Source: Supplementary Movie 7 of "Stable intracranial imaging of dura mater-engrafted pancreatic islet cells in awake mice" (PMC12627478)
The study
The authors transplant isolated mouse pancreatic islets onto the dura mater, the outermost meningeal layer of the brain, under a glass cranial window, and image the grafts by confocal microscopy in living mice, either awake and head-fixed or anaesthetised.

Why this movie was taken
It is one of three recordings (Movies 5 to 7: awake, Hypnorm, isoflurane) used to compare beta-cell calcium activity between states; this one is under isoflurane. Donor islets are from Ins1Cre:GCaMP3 mice, so the calcium sensor GCaMP3 (shown in grey, brighter when cytosolic calcium rises) is expressed only in insulin-producing beta cells; recipients are C57BL/6J females. One panel, a single confocal plane at 1 frame per second, displayed at 10 frames per second (10x real time). The file opens with a text card; the clock reads hh:mm:ss and ends at 00:11:06. Scale bar 50 µm. Whether glucose was injected before this recording is not stated.

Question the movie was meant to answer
What does calcium in the beta cells of the graft do over time under isoflurane, in individual cells and across the islet?

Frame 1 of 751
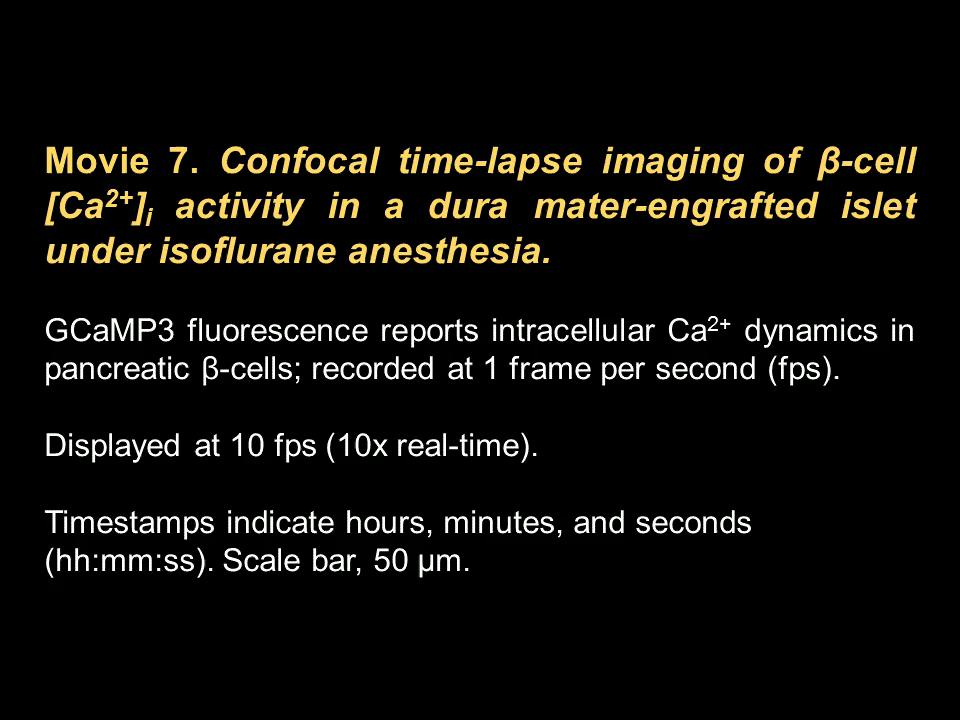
The system is a pancreatic islet living outside the pancreas, grafted onto the dura mater of a mouse, where it depends on ingrown host vessels for glucose, oxygen and a route for insulin. Its beta cells act as glucose sensors: in islets generally, glucose metabolism raises the ATP/ADP ratio, KATP channels close, the membrane depolarises, and calcium enters through voltage-gated channels to trigger insulin exocytosis. Gap junctions of connexin 36 couple neighbouring beta cells, so at stimulating glucose their calcium often rises and falls together, sometimes as waves crossing the islet, while at low glucose most cells stay quiet. GCaMP3 is expressed only in the donor beta cells, so it reports this step just upstream of secretion; alpha and delta cells, vessels and nerves are unlabelled.

The recording asks how this activity behaves under isoflurane. From other work, volatile anaesthetics tend to impair insulin secretion and raise blood glucose, probably in part by favouring open KATP channels, and they also alter autonomic tone and blood flow, so activity could be damped or less coordinated. The opening frame is only a title card, with no cells in view, so the graft's calcium state, and whether its cells are active or synchronised, cannot yet be judged.

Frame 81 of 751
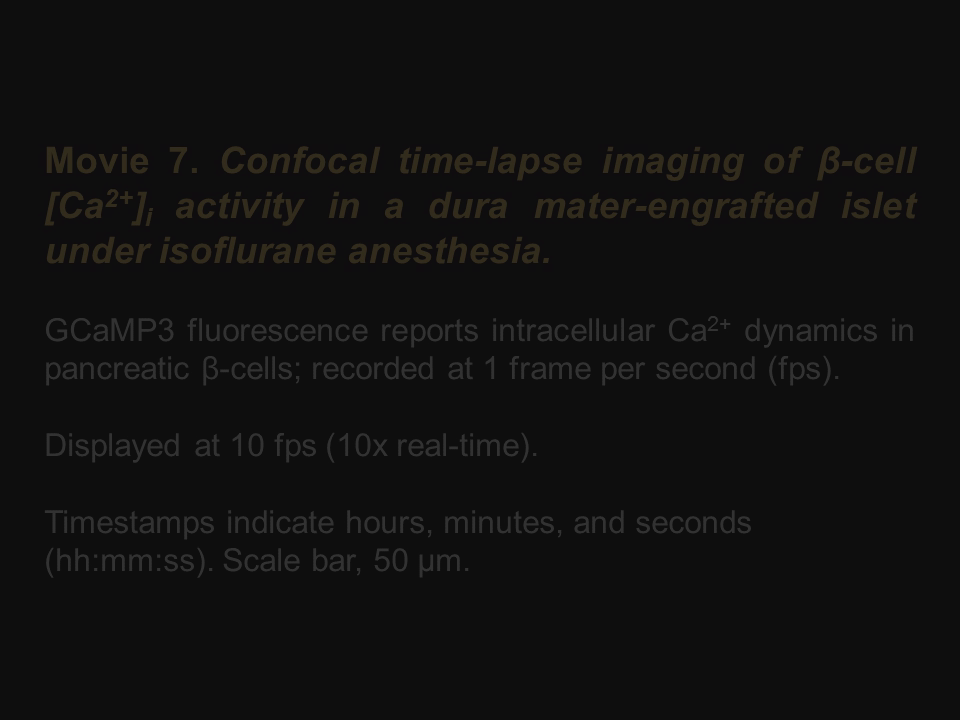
The graft's beta cells are still out of view: the title card is only now fading out, so this interval says nothing about their calcium, and the dimming must not be read as a fall in GCaMP3 signal. No recorded time has passed for the islet.

When the cells appear, GCaMP3 brightness alone will be a poor guide to activity, because a steadily bright cell may simply carry more sensor or lie better in the focal plane; a rise and fall within the same cell is what would report calcium entry. At one frame per second, the slow oscillations of tens of seconds to minutes known from other islets should be resolved, but single action potentials will not be. If isoflurane does hold KATP channels open, the expectation is few or small transients, with any that occur confined to scattered cells; brightening shared across neighbours would argue that coupling and excitability survive.

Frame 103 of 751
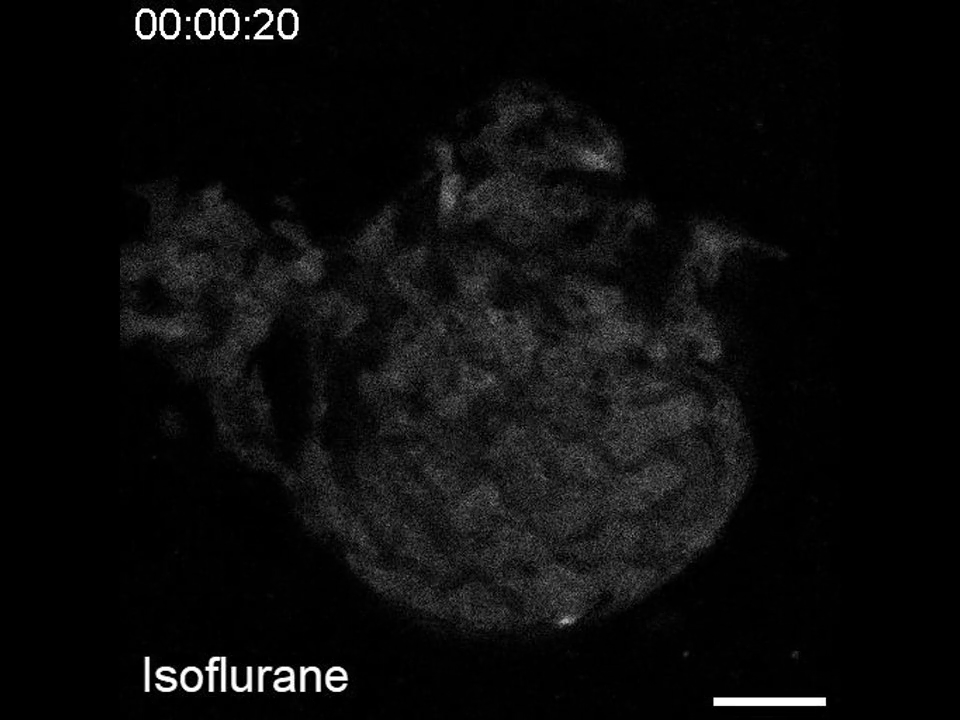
The graft's beta cells come into view with low, steady calcium, and this quiet spell is just ending by 20 s. GCaMP3 is dim and nearly even across the rounded main body, roughly 200 µm wide, and its looser side lobes. It stays flat from 10 to 16 s; the apparent rise before 10 s is the movie's fade-in. The side lobe then lifts from about 18 s and the main body by 20 s, both slightly. A few bright spots at the edges keep their intensity through the quiet part, so they probably mark cells with more sensor or persistently raised calcium rather than firing.

The signal-free clefts between beta cells probably hold ingrown vessels, stroma or other endocrine cells, none of them labelled. The quiet fits membranes held hyperpolarised by open KATP channels, whether because glucose is low or because isoflurane favours that state. It could equally be the silent phase of a slow oscillation, since such a short spell is briefer than many cycles in other islets, so suppression cannot be claimed.

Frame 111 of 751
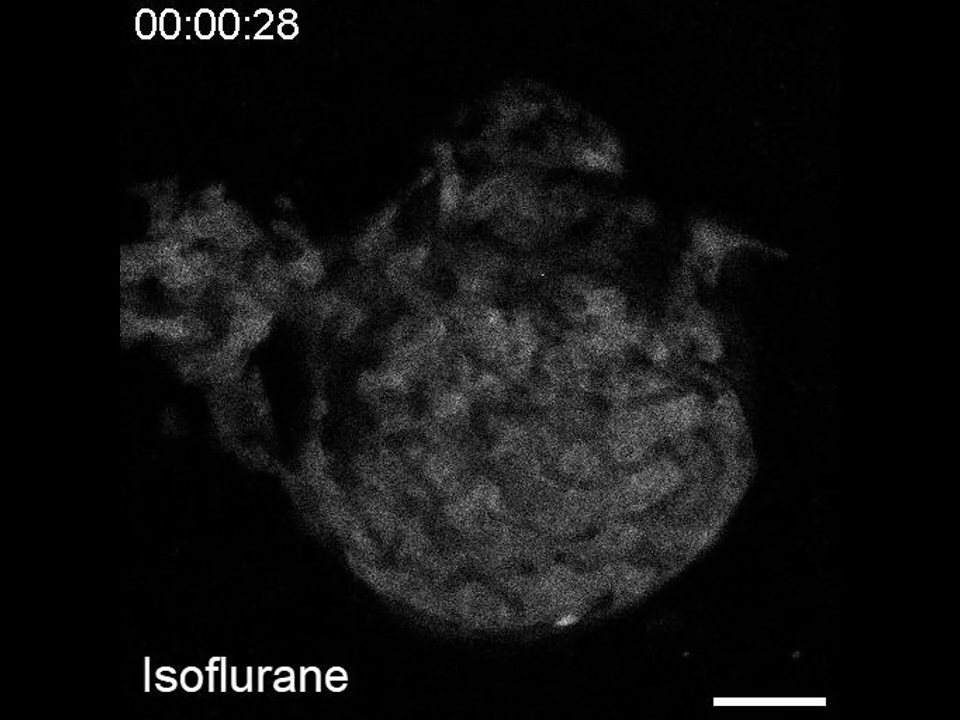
Beta cells in the main body and the side lobe now raise their calcium together, with the side lobe slightly ahead. Between 20 and 28 s GCaMP3 climbs by 75 to 85% above rest across the main body, while the side lobe more than doubles; by 24 s it has nearly doubled when the main body is up by about half. The upper lobe and the group below it do not respond yet. The bright spot on the lower margin brightens by almost half, so it contains responsive cells, whereas the bright cell at the upper lobe's edge stays level, which argues against a simple change in display gain.

Within the main body no cell clearly flashes first and the rise is nearly simultaneous. The likeliest reading is a shared depolarisation: KATP conductance falls below threshold, voltage-gated channels open, and connexin 36 coupling spreads the current between neighbours. The silent upper lobe and the early side lobe suggest weaker coupling to these outlying regions. The ramp over several seconds would fit the start of a slow oscillation, making the earlier quiet look more like a silent phase than lasting suppression by isoflurane. A later fall and repeat in the same cells would settle it.

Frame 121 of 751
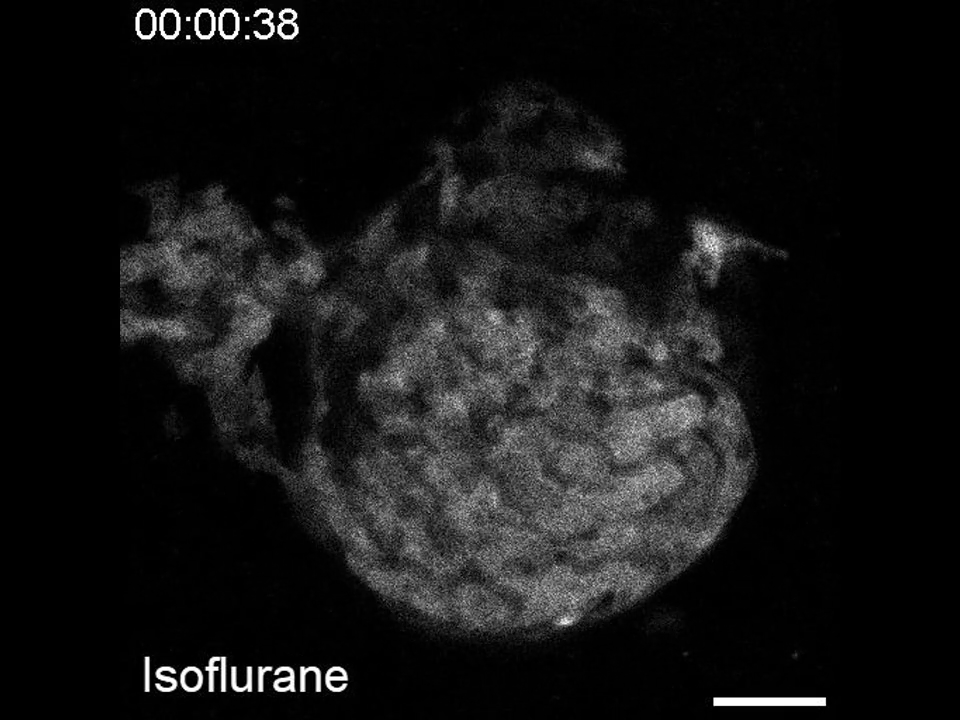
The islet's shared calcium rise continues from 28 to 38 s and now recruits the spur. By 38 s GCaMP3 stands at about 2.4 to 2.7 times its resting level across the main body, with the lower half slightly ahead of the upper. Two elongated clusters beside a curved, unlabelled cleft look brightest, the larger about 40 µm long and so probably several cells. Yet they rise by much the same factor as their neighbours, so they probably carry more sensor or lie better in the plane rather than admitting more calcium. The spur cells start slowly, then double between 30 and 38 s.

The upper lobe and the group below it still do not respond, and the outlines hold still, which makes a focal shift a weak explanation. A small isolated patch just beyond the lower margin, about the size of a cell or two, also brightens from about 30 s. Connexin 36 coupling probably spreads depolarisation through the mass but does not carry it to the upper lobe. No wavefront is visible within the main body. Isoflurane therefore has not abolished beta-cell calcium responses, but without a full fall and repeat this is not yet an oscillation.

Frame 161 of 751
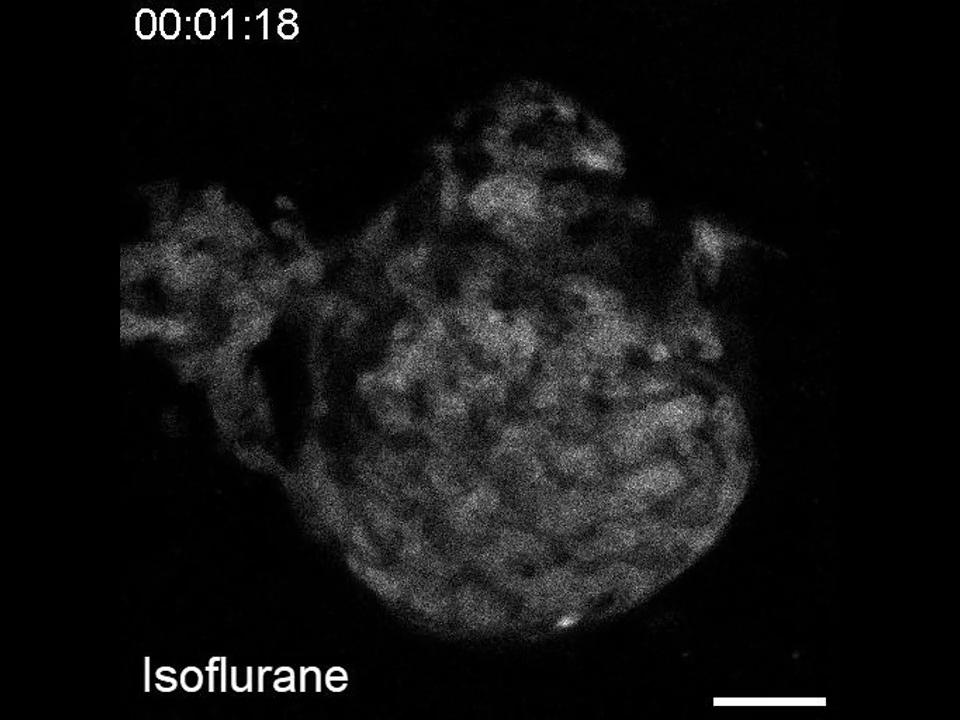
The main body's beta cells hold a calcium plateau from about 42 to 66 s and then begin to come down. The lower half sags first and has lost about a third of its peak by 78 s, when the upper half has lost less. The elongated clusters by the curved cleft are near their brightest around 46 s. The spur cells drop from a peak near 40 s to a lower level that they hold, and the isolated patch beyond the lower margin goes dark by 54 s.

The upper lobe and the group below it now join in, some 20 s after the main body: both start near 40 s, and the group climbs until about 70 s while the main body is already easing. One cell within that group flares at 66 s and is falling by 70 s. A cell at the main body's upper edge brightens briefly near 46 to 48 s, and a small group at its side does so at 70 s. Such out-of-phase responses suggest weak coupling between regions, or different local glucose and oxygen supply. Repolarisation through reopening potassium channels, plus calcium pumping, probably drives the decline. A repeat is still needed to call this oscillation.

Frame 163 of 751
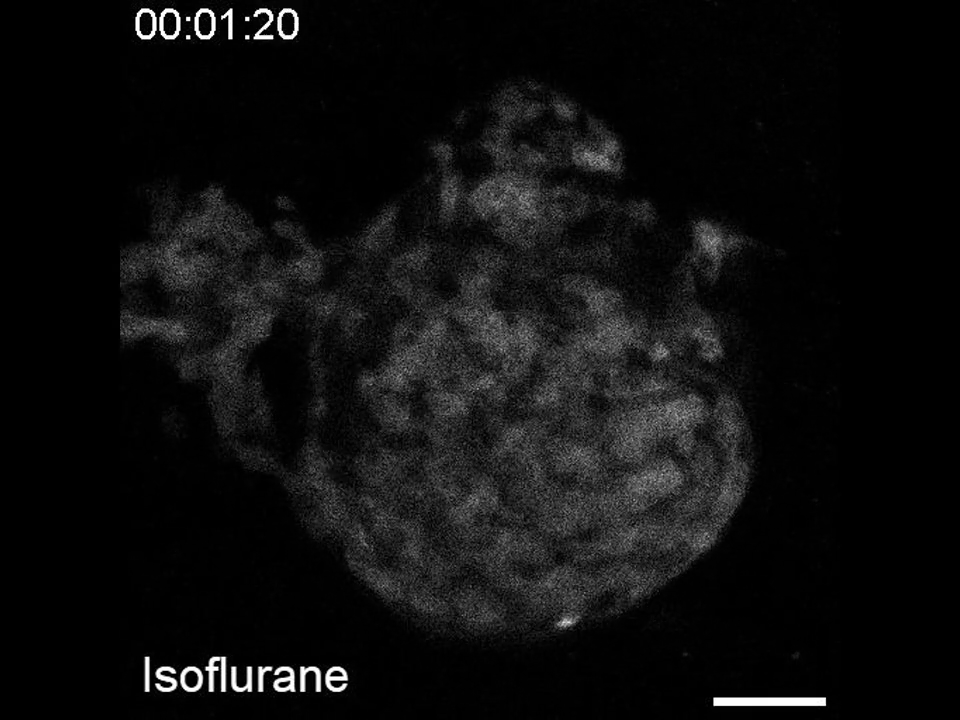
The beta cells' fading calcium signal takes a sudden further step down, as if the coupled cells were now closing their calcium channels almost together. Between 78 and 80 s GCaMP3 drops by about a quarter across the main body, the side lobe and the group below the upper lobe that had stayed raised. Two seconds is long enough for this to be real: GCaMP3 releases calcium with a half-time of roughly 0.1 s at body temperature in vitro (PMC4630588), so the sensor can follow the cytosol as pumps clear it.

The fall is uneven. The elongated clusters by the curved cleft lose somewhat less and still stand out from their neighbours, and the bright cell at the upper lobe's edge, the spur and the hook-shaped group below it lose only about an eighth. The tissue does not shift in the plane, and the pattern of bright and dark cells is kept, so a movement out of focus is not needed to explain the step. Regions that had just been out of phase now dim together, which fits coupling that becomes strong enough to end the active phase across the islet even though its start was staggered.

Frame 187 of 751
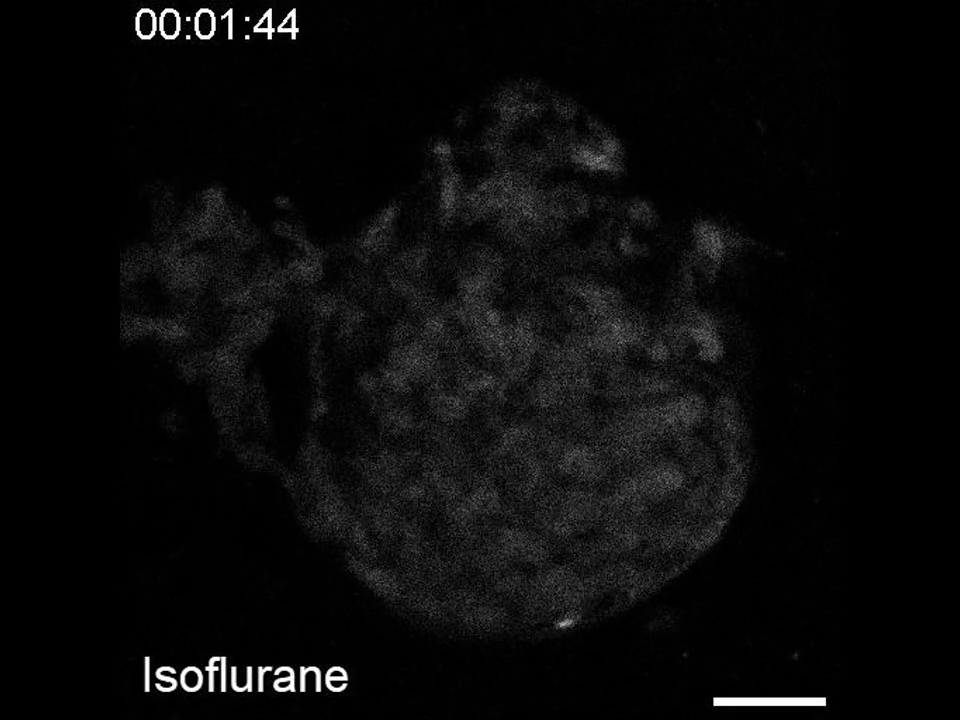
The beta cells do not rebound: their calcium falls fast until about 84 s and then drifts down slowly to 104 s across the main body, side lobe and upper lobe. The group below the upper lobe, the last region to stay raised, loses most of its excess by 84 s, and the elongated clusters by the curved cleft fade until they barely stand out. GCaMP3 unbinds calcium well within a second, so the slow tail reports the cells themselves. The quick part probably follows channel closure as potassium channels reopen, while the slow part may reflect stores leaking calcium back or pumps working at low calcium; the movie cannot tell these apart. The islet has entered its silent phase.

Not every cell is silent. The isolated patch beyond the lower margin switches on at 90 s and off by about 106 s, although a constant speck beside it does not change and the islet margin keeps fading. It therefore looks like a detached beta cell or pair of cells with its own calcium pulses. A ring-like cell near the spur also brightens from 98 s. The hook-shaped group below the spur simply settles to a rather bright resting level, so it probably carries more sensor.

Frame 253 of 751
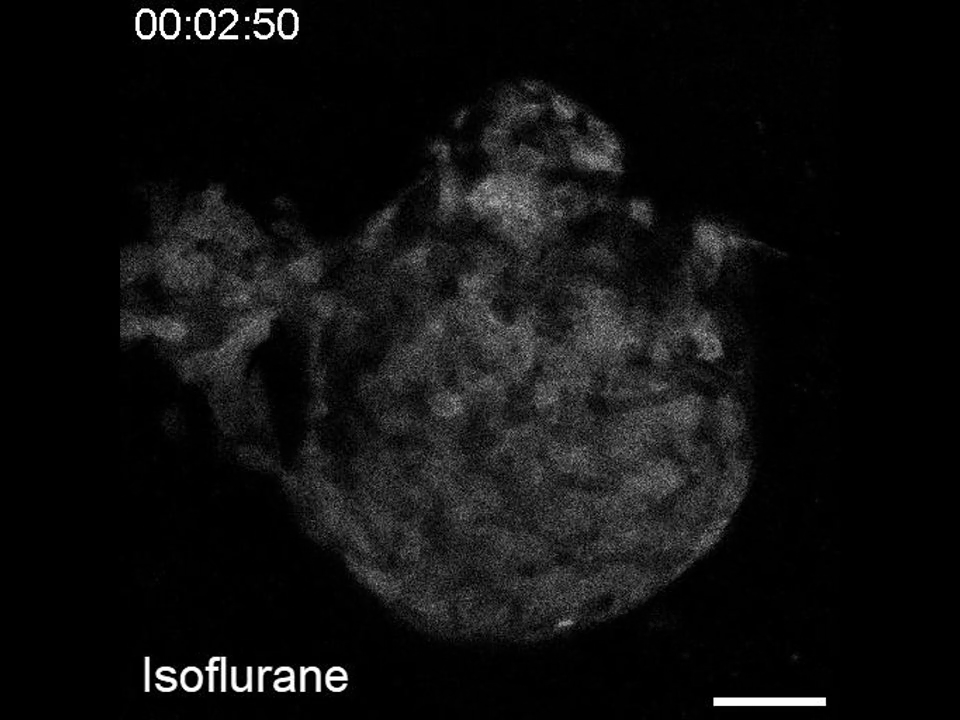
The islet's beta cells have come out of their silent phase and begun a second shared calcium rise, so the slow oscillation now has its repeat and persists under isoflurane. Calcium stays low until about 138 s, apart from the ring-like cell near the spur, which stays raised from 98 s and goes quiet by about 144 s. The group below the upper lobe and the upper lobe itself start near 140 s and are well up by 148 s, as is a single cell between that lobe and the spur, which is past its peak by 170 s. The side lobe and main body only begin to lift at 156 to 158 s, about 138 s after the first shared rise, and brighten broadly by 170 s, with the side lobe again some 5 s ahead.

The order has changed: the group below the upper lobe lagged the first rise by about 20 s but leads this one by about 15 s. That supports loose coupling, with regions reaching threshold on their own schedules; either current spreading through gap junctions or a later shared metabolic or blood-borne drive could recruit the main body. Staggered recovery in cells side by side cannot be produced by a change of focus, so the earlier dimming was mainly a fall in calcium.

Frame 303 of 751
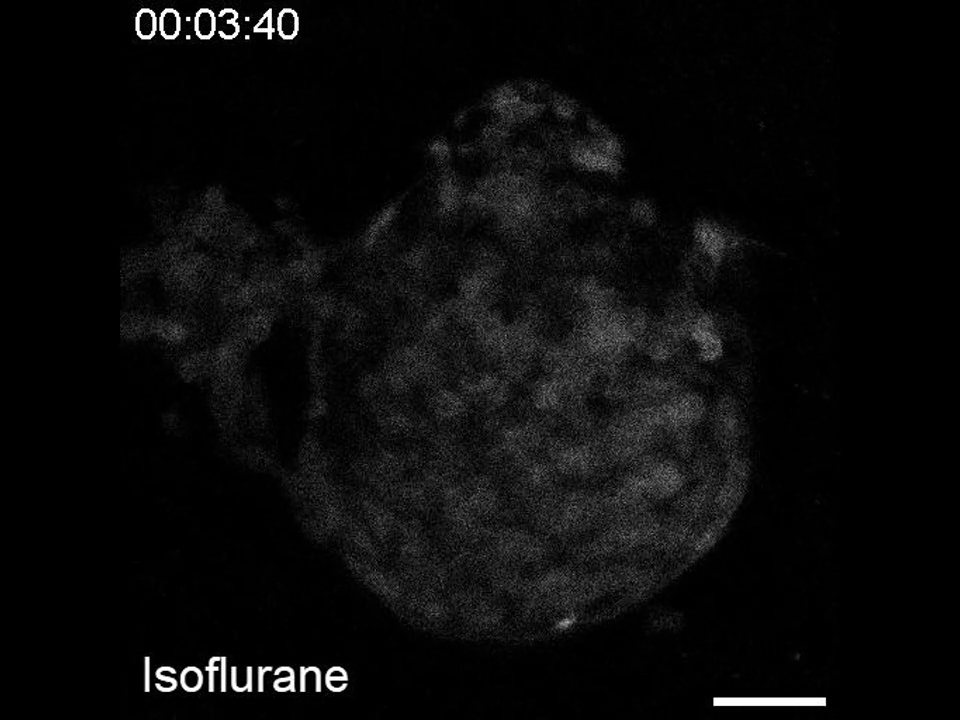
The beta cells complete a second shared calcium cycle. GCaMP3 climbs across the main body to a broad plateau at about 186 to 202 s, roughly 140 s after the first peak, then falls steeply from 212 to 220 s. The matching interval and similar active phase of about 50 s at half height fit a slow oscillator, in other islets usually attributed to linked metabolic, KATP and calcium feedback.

The group below the upper lobe, which led the rise, also leads the decline: it fades from 186 s and is dim by 202 s. The spur follows by 202 s and the side lobe drops by 212 s, while the elongated clusters by the curved cleft stay raised to about 214 s and go last. Repolarisation thus passes across the islet in steps, as weak coupling would allow. One small cell at the upper lobe's tip flares near 188 s. Of two round mid-islet cells, the one nearer the side lobe is already low at 212 s while the other is still bright.

The isolated patch beyond the lower margin switches on near 216 s, just as the islet falls silent, so it runs on its own schedule.

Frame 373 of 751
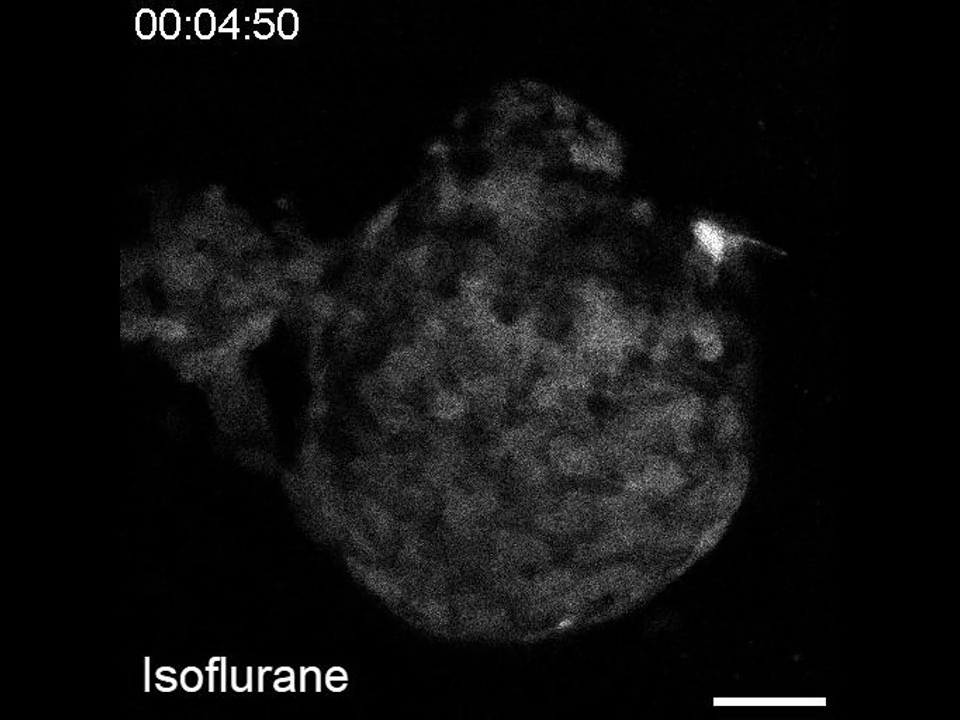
The beta cells pass through another silent phase and start a third shared calcium rise under isoflurane. GCaMP3 sinks across the main body and side lobe to a low at about 242 to 270 s, then climbs by 278 s and strongly by 290 s. The main body starts near 274 s, about 116 s after the second rise, so the cycle is regular but shorter than my 140 s. The detached patch beyond the lower margin, on until about 226 s, stays dark through this silence.

The single cell between the upper lobe and spur is first, rising from about 252 s, peaking near 276 s and fading by 290 s, much as in the second cycle. The spur cells follow from about 260 s and are intense by 278 s. The upper lobe and side lobe reach half their rise near 278 s, some 6 s before the main body, whose two halves start together, although the upper half gets nearer its plateau by 290 s. The group below the upper lobe no longer clearly leads. Calcium waves in islet tissue run at roughly 20 to 200 µm per second in other work (PMC3554663) and would cross this graft within about 10 s, so the longer lead of the marginal cells probably reflects weak coupling and their own lower threshold or local supply.

